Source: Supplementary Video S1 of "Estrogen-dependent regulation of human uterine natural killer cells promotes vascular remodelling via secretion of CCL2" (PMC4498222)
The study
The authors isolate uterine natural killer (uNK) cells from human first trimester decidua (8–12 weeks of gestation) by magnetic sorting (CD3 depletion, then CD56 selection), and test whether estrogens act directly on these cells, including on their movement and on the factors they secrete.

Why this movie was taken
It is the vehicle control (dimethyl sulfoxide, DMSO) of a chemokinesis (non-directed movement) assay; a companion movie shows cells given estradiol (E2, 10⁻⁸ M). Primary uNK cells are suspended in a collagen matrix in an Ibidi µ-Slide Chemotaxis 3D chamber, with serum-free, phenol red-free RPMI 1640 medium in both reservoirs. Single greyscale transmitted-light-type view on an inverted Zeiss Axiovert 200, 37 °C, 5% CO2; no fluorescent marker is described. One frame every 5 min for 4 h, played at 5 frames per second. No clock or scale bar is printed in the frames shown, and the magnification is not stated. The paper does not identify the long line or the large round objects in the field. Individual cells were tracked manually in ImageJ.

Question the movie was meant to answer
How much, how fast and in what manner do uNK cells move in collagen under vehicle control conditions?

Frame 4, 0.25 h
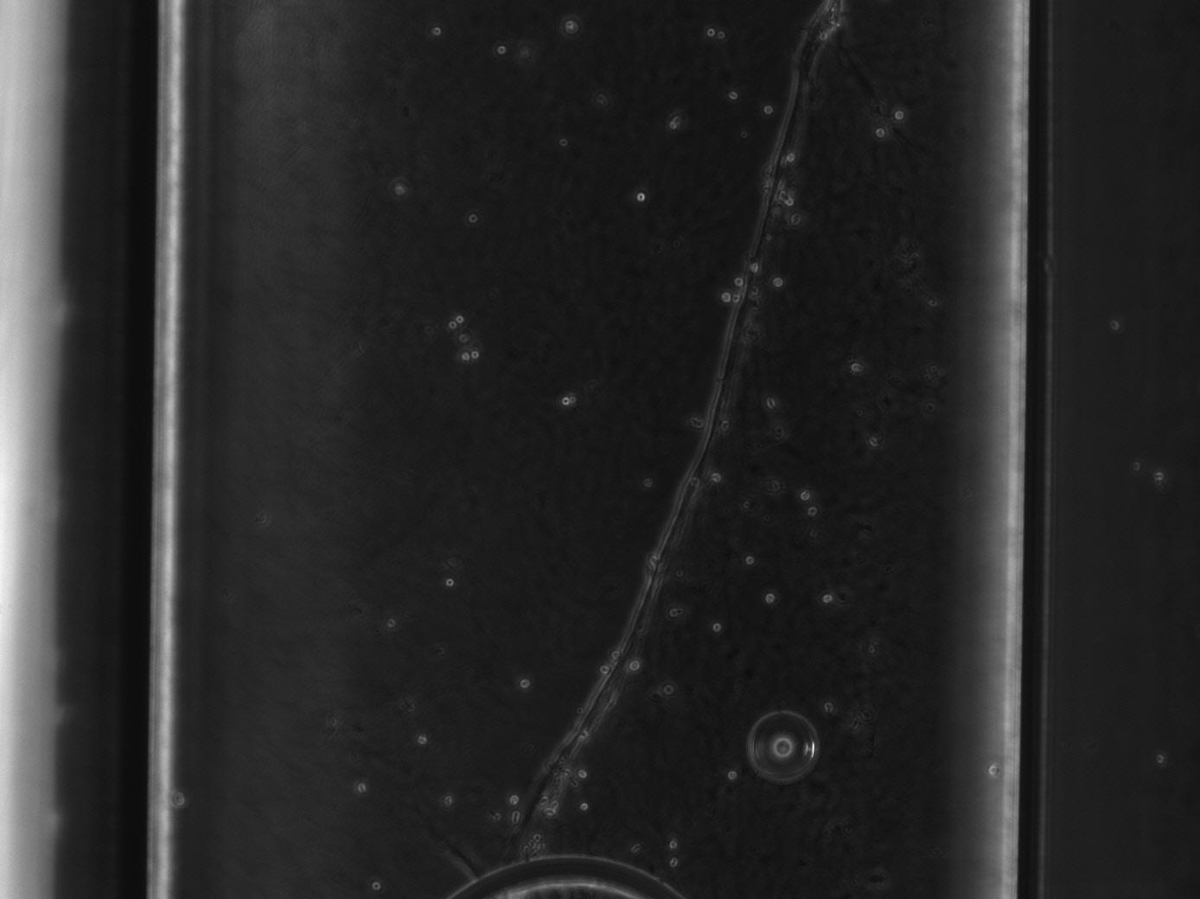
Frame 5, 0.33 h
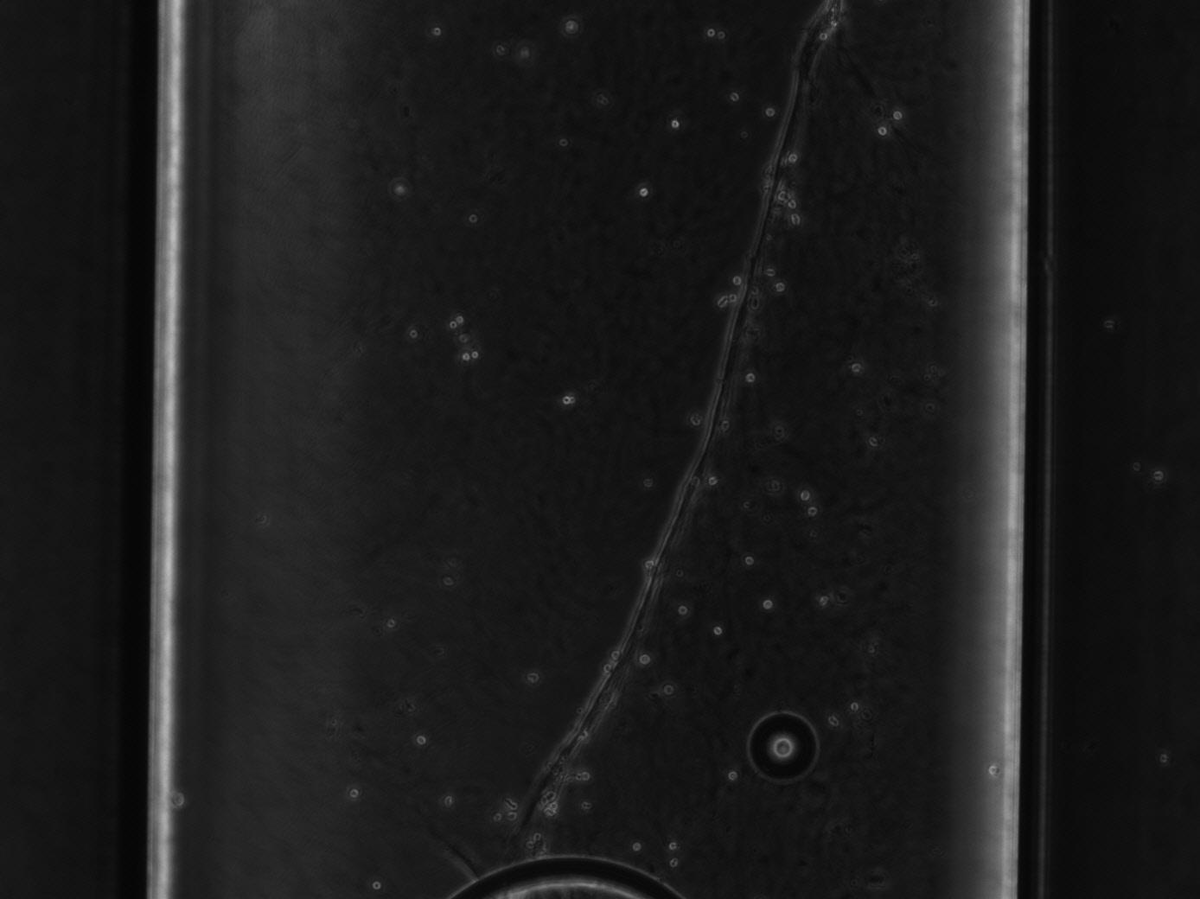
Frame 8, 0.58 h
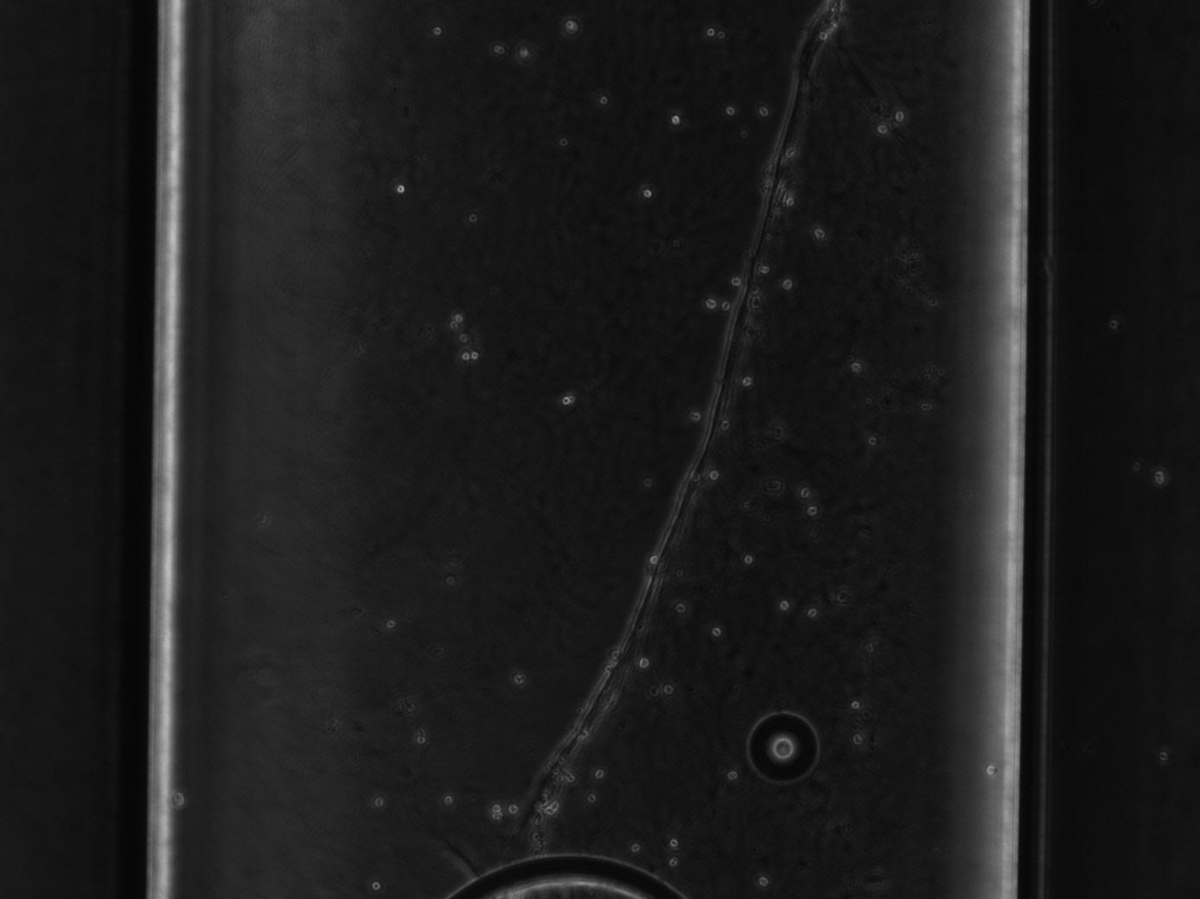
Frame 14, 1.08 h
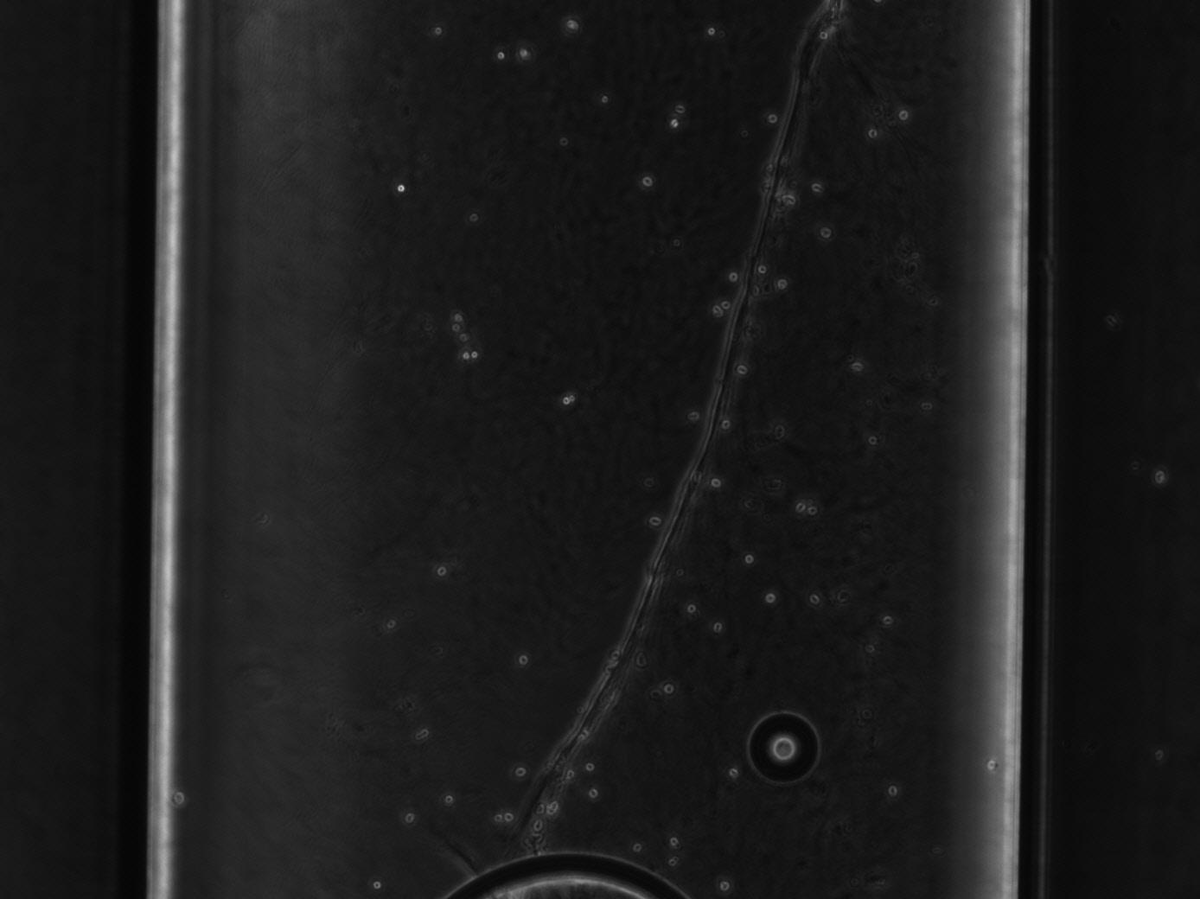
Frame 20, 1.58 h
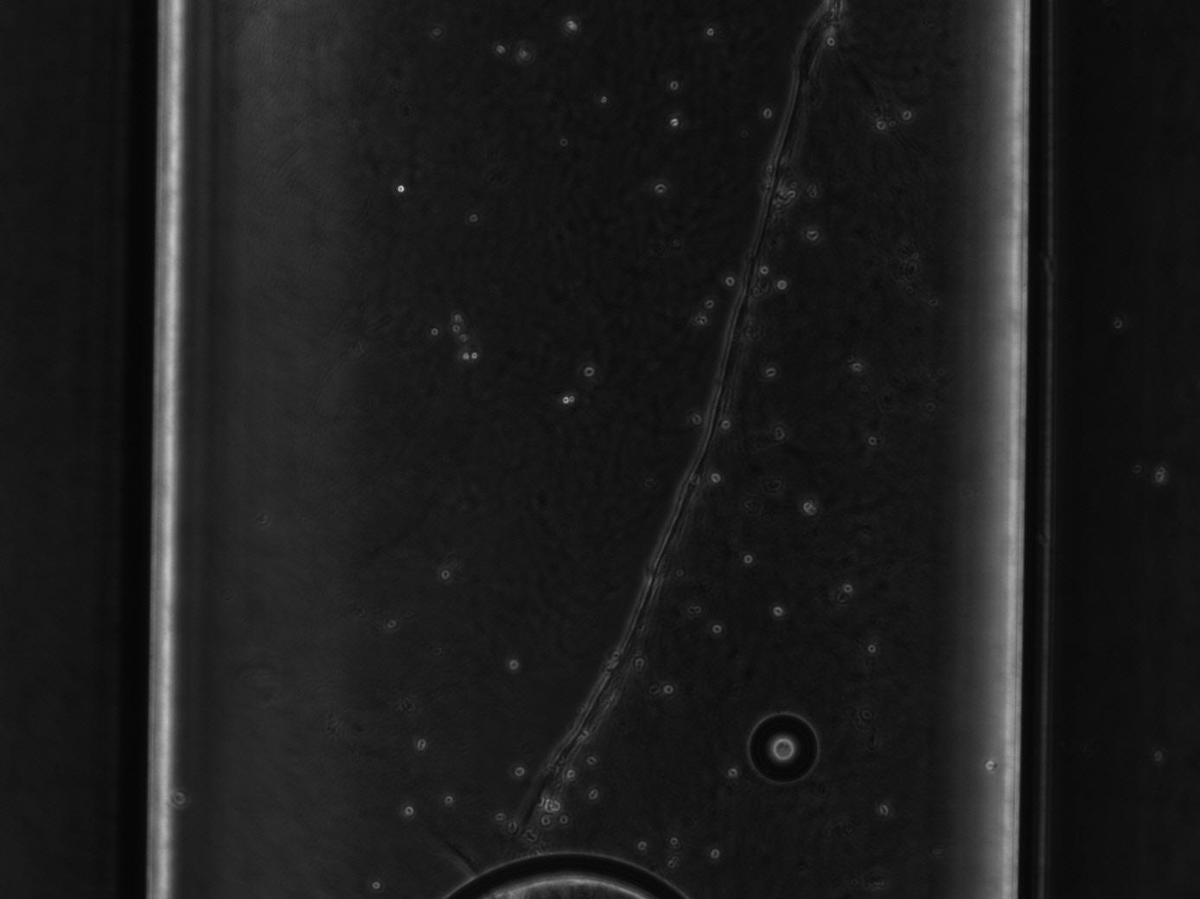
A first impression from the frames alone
A motile cell shuttles around a compacting group for about two hours, then stops and compacts beside it. Seen: from frame 3 to about frame 25 this cell moves in and out of focus and shifts by a few cell diameters, but never leaves the group's neighbourhood. From about frame 28 its sideways position barely changes, and from about frame 32 it is mostly a small, bright, solid point like the compacted group cells; it dims briefly near frame 47. Identity through the defocused gaps is inferred. If it is one cell, this is the clearest case of a crawling cell becoming a compact, still one, so not every compacted cell was dead from isolation. Inference: it could be lost survival support, local death spreading within a group, killing between NK cells, or confinement in a gel pocket followed by death.

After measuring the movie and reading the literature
A wandering immune cell slows to near standstill
One uterine natural killer cell beside a small cluster in a collagen gel roams for about two hours, is then penned into about one cell diameter and almost stops, but its bright compact look keeps flipping back within five minutes, so the movie cannot show that it died.

What cannot be tested comes first: the movie has no death marker, no depth information and ends at four hours, so neither death nor its cause can be established. This is one cell.

The cell is real. Beside a loose group of about five nearly motionless uterine NK cells, a sixth wanders in the control gel, dipping in and out of focus, never more than about 55 µm from the group's centre. Its identity through the faint stretch, frames 4-14 and 25, is inferred.

It slows. Median displacement per five minutes falls from about 9.4 to 6.9 to 3.4 µm, and from frame 28 its displacement hardly grows with time: it is penned into about one cell diameter (scale inferred). Some late jitter is an effect of focus. In bright frames alone it still wanders over a 3.9 µm radius in frames 30-34, but only 1.5 µm in frames 42-49, with final steps of 0.7-2.7 µm. Anchored cells wobble 0.2-0.5 µm. So the reader was nearly right about stopping, but it comes later, near frame 42.

Lasting compaction is not shown. The solid bright point appears at frame 22 and is a ring at 23; it dims at 35-38, 45 and 47, with twofold swings in one interval. At these swings at most 1 of 50-54 anchored tracks changes as much, so the cell itself changes depth, orientation or shape. One estradiol-treated cell flips between ring and point over frames 19-30 and then moves off, so at least once a bright point was not final.

Several measurements go the other way. Across frames 28-49 the peak rises and the image narrows; total signal rises with it rather than staying constant; and in the control movie solid images are commoner in still cells than in moving ones (11.4% against 3.2% of frames). Nor does jitter prove life: late movement is below free diffusion of an 8 µm sphere, and early movement exceeds it only modestly (P=0.017).

The simplest account, about 60%, is a confined low-motility phase. NK cells in collagen are known to alternate between movement and arrest, averaging 106 minutes per mode, with arrested cells rounder and some perhaps dying. Death after crawling remains possible, about 20%. The source paper plots only pooled velocity and distance and reports over 94% viability at isolation. Killing, spreading death and lost survival support are untested here. All that is left as new is one more example, in a uterine NK cell; interest is low.

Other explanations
1) Death of a formerly crawling cell, the reader's main inference: about 20%. For: near-standstill and a narrower, brighter image at the end. Against: flips at 35-38, 45 and 47; no blebbing or fragments visible, at a resolution (cell about 8 px) that could miss them. Untested.
2) Passive cell, alive or dead, loose in a fluid pocket. Free diffusion of an 8 µm sphere allows 98.8 µm² per 5 min; late 38.8 is below that, so late jitter is no proof of life. Early 165 exceeds it modestly (P=0.017), and defocus-linked centroid error could contribute, so active crawling is likely, not certain. About 15%, overlapping with 1.
3) A different cell replaces the first in the defocused gaps (4-14, 25): about 10%; no second cell is seen entering.
4) Global focus or stage artefact: rejected for the swings (0-1 of 50-54 anchored tracks); a slow focus trend remains possible, since anchored cells also change between ring and point.
5) Killing between NK cells, spreading death, lost survival support: none tested by this movie; no positive evidence; under 5%.

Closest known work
Nearest: PMC6650390 (opened, passages): NK cells in 3D collagen alternate between movement and arrest (40% of time arrested, mean 106 min per mode); arrested cells are confined and rounder, and a fraction may be dying. Same: slowing into confinement, round look, doubt about death. Differs: NK-target microwell assay with volumetric imaging, not uterine cells in this chamber.
PMC3945532 (opened, passages): resting blood NK cells spend 89% of time in arrest and are small and round, in microwells.
PMC7105323 (opened, passages): same group, uNK velocity and distance over 2 h; no single-cell arrest in the passages read.
PMC4498222 (opened): source.
Left as new: only that one uNK cell in this movie shows it.

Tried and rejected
First crop missed the group. My first draft said the cell never stops and that its total signal was nearly constant; a check contradicted both and they were withdrawn. Population conversion counts from automatic linking (0 of 7 in S1, 5 of 41 in S2) are not used: S2 tracks swap identities. Rough S1 comparison: of 16 mobile tracks, 2 slow more than twofold and 1 speeds up more than twofold. Brightness swings >1.7-fold after frame 28: S1 4 of 16 mobile and 3 of 41 static tracks; S2 50 of 93 and 8 of 54, the mobile S2 figure inflated by swaps. Global flicker rejected. Outlier positions were seeded by hand, then refined. 'Compacting group' was not tested as shrinkage: one group cell narrows to a point while another blurs. Searches for motility loss before death in uNK cells found no direct match.

